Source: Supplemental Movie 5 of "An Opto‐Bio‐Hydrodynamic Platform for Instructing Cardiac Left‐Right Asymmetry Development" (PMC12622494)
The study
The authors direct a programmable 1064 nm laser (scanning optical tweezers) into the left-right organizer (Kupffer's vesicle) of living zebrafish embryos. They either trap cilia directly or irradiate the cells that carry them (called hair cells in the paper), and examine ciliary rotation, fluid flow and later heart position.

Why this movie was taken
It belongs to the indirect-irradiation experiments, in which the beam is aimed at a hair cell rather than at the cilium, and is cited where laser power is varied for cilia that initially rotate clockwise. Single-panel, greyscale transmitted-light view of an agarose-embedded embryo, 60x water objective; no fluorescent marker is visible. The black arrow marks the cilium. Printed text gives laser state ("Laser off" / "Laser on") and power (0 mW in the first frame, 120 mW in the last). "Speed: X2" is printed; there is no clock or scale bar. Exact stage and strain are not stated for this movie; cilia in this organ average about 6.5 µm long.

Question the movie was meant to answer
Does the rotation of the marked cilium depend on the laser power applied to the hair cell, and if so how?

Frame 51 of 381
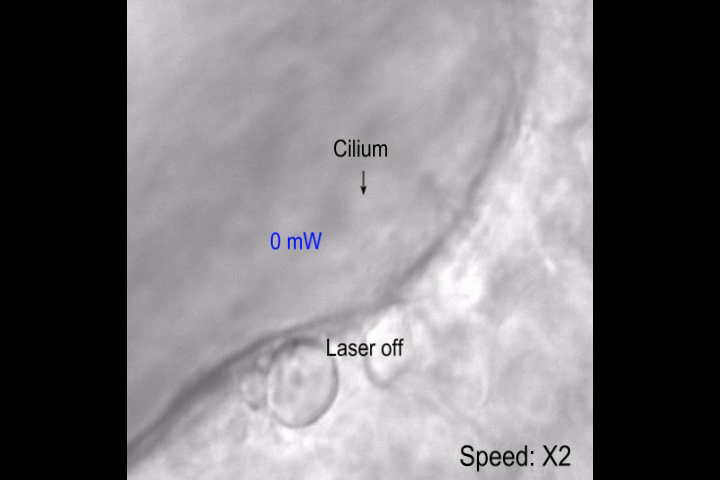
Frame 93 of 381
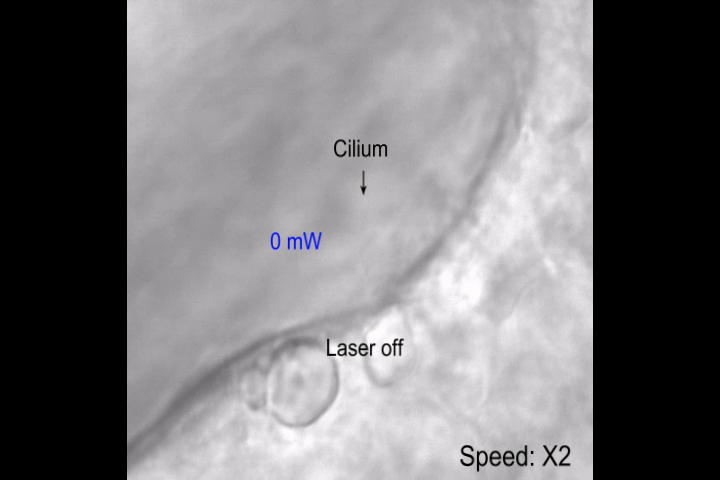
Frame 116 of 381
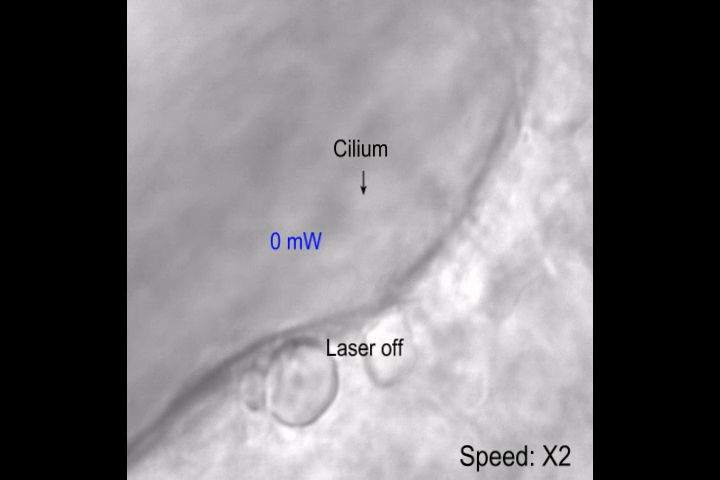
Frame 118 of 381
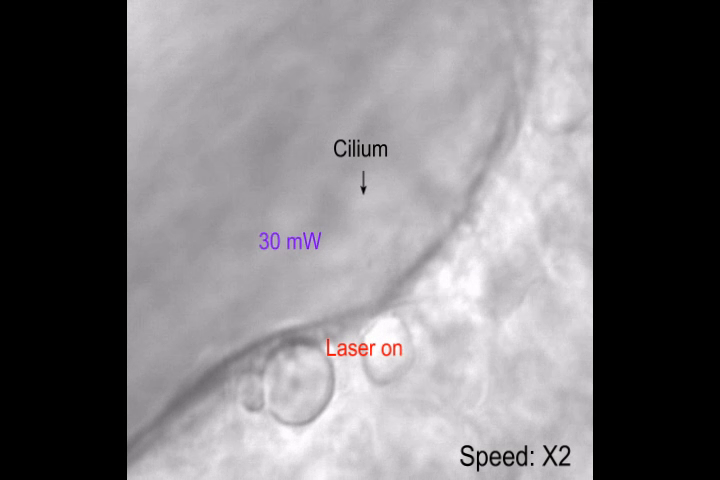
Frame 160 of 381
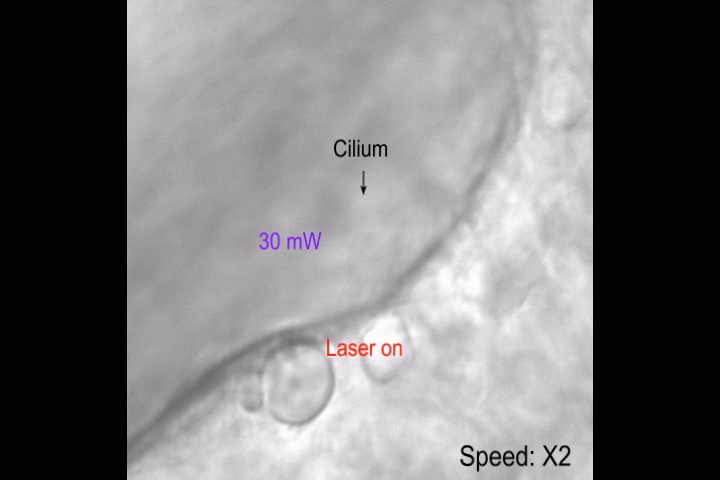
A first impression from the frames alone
Apparent rotation climbs at every power step, and the increments grow. Seen: about 0.19, 0.24, 0.29, 0.36 and 0.49 turn per frame at 0, 30, 60, 90 and 120 mW, with no stop and no slowing average. The increments are about 0.05, 0.05, 0.07 and 0.13, so the curve bends upward instead of saturating; each step multiplies the apparent rate by roughly 1.2 to 1.4. Inference: the cell body can tune the axoneme's drive in a graded way, as with an Arrhenius-like temperature effect or a dose-scaled signal, not an on/off switch. Limits: one cilium, overlapping ranges, power only rises, and aliasing is unresolved.

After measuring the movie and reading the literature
Laser-driven ciliary speed-up, possibly distorted by slow filming
The marked cilium does appear to turn faster as laser power on its cell rises, which the paper already plots, but other flickering spots in three films shift in ways that leave open whether the camera is undersampling faster cilia, so apparent speeds and directions cannot be trusted from these films alone.

What cannot be settled comes first. True ciliary frequency was not measured, the ciliary frame rate was not found, and a motion-blur test failed to separate fast from slow rotation. The cause of any speed-up is therefore untested.

The film shows one cilium of the zebrafish left-right organizer, whose whirling drives the flow that sets body asymmetry. Its apparent rate is 0.186, 0.270, 0.271, 0.338 and 0.483 turn per frame from 0 to 120 mW: a rise at 3 of 4 steps. Growing increments are not established, 60 mW slows within the step, and the film is five joined excerpts. The last rate lies at the sampling limit.

The trend is not new. The paper states it, cites this movie, and plots it in Figure 3c, from about 9.9 to 15.7 rev/s. Figure 3b,d shows it reverses when the laser is off. Flow in Figure 4c also rises with power but flattens, which does not support an upward bend.

Apparent speed may still mislead. In each of three movies I found one neighbouring flickering spot. In the main movie it falls at 3 of 4 steps, from 0.500 to 0.241, while the marked cilium rises; folded by sampling, that is a gain of 0.26 against 0.30. In S4 a neighbour gains 0.16 in an unchanged sense while the marked cilium passes from 0.074 anticlockwise to 0.094 clockwise, a gain of 0.17. In S3 the first gain agrees and the second does so only if folded. Cilia of this organ filmed at 500 frames per second beat near 34 Hz, against a mean of 12 rev/s here, and low frame rates are known to misreport ciliary frequency.

Several results go the other way. Only 1 of 3 neighbours moves opposite to its marked cilium, and the authors' two-direction view also allows that. It is faint, its sign tests are mixed, and 4 of 104 tiles correlate as strongly. In S4 the neighbour holds still while the marked cilium slows by 0.03, and its two values sit near compression harmonics. The supplement's caption S10 reports gains from 1.6 down to 0.16 with distance, against an equal shift everywhere. The paper names a high-speed camera.

I put undersampled, truly faster cilia at about 55% and face value at about 35%. The claim reaches only these three films. Filming at 500 frames per second or more, with powers in random order, would decide.

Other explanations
(a) Face value, about 35%: rates lie below half the frame rate; clockwise cilia accelerate and anticlockwise ones slow and reverse, by photothermal calcium signalling (authors). For: consistent apparent direction; a high-speed camera is named; Figure 4c flow, measured on particles and not on cilia, rises with power. Against: smooth passage through zero in S4 and Figure 3e,f, and rates about three times below 500 fps values. (b) Elapsed time or dose: power only rises in this movie, but Figure 3b,d,e,g shows reversal at switch-off; under 5%. (c) Drift, focus or compression as sole cause: the cilium image cycles visibly; under 5% for the marked cilium, but more plausible for the faint neighbours. (d) The reader's upward-bending drive: direction supported, curvature not; Figure 3c is convex, 3f sigmoidal, and Figure 4c flow flattens. Arrhenius and calcium routes cannot be separated here.

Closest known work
PMC12622494 (source, opened): same power dependence, already plotted; takes speed and direction at face value. PMC5383854 (opened, passages): cilia of this organ at 500 fps, 33.9 Hz wild type; no laser. PMC9178357 (opened, passages): low frame rates misreport ciliary frequency, at least 150 fps advised; mouse tissue, no reversal. Nearest overall is the source itself; what is left as new is only the suggestion that its rates and reversals may be folded by sampling. PMC3555903 (opened): abstract, spectral analysis. PMC7720908 (search listing only): aliasing in microscopy.

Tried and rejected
Second harmonic of the marked cilium as source of the main-movie neighbour: folded values 0.37, 0.46, 0.46, 0.32, 0.03 do not match. Tile null: of 104 tiles, 4 had r<=-0.9 and 1 had r>=0.9, so the correlation alone is weak; the neighbour has the second-highest minimum signal (1.73); the highest (1.92, lower-left edge) rises, 0.137 to 0.475, but its 0 mW peak is 0.484 in another tiling. Neighbour sign against the 60 mW template: pos/neg 0.32, 2.04, 10.6, 2.79, 0.61, so 0 and 120 mW disagree or are ambiguous. S3 neighbour sign undecided (0.98-2.1). S4 neighbour does not change in the 'deceleration' segment (0.166) although the marked cilium slows 0.074 to 0.047: a mismatch to a common shift, since that slowing would be +0.03. Blur clock: inconclusive. Simple S4 spectrum missed the reversal; the phase template found it. Searches for laser or temperature effects on these cilia found nothing closer. Playback rate unread, so no Hz claimed.

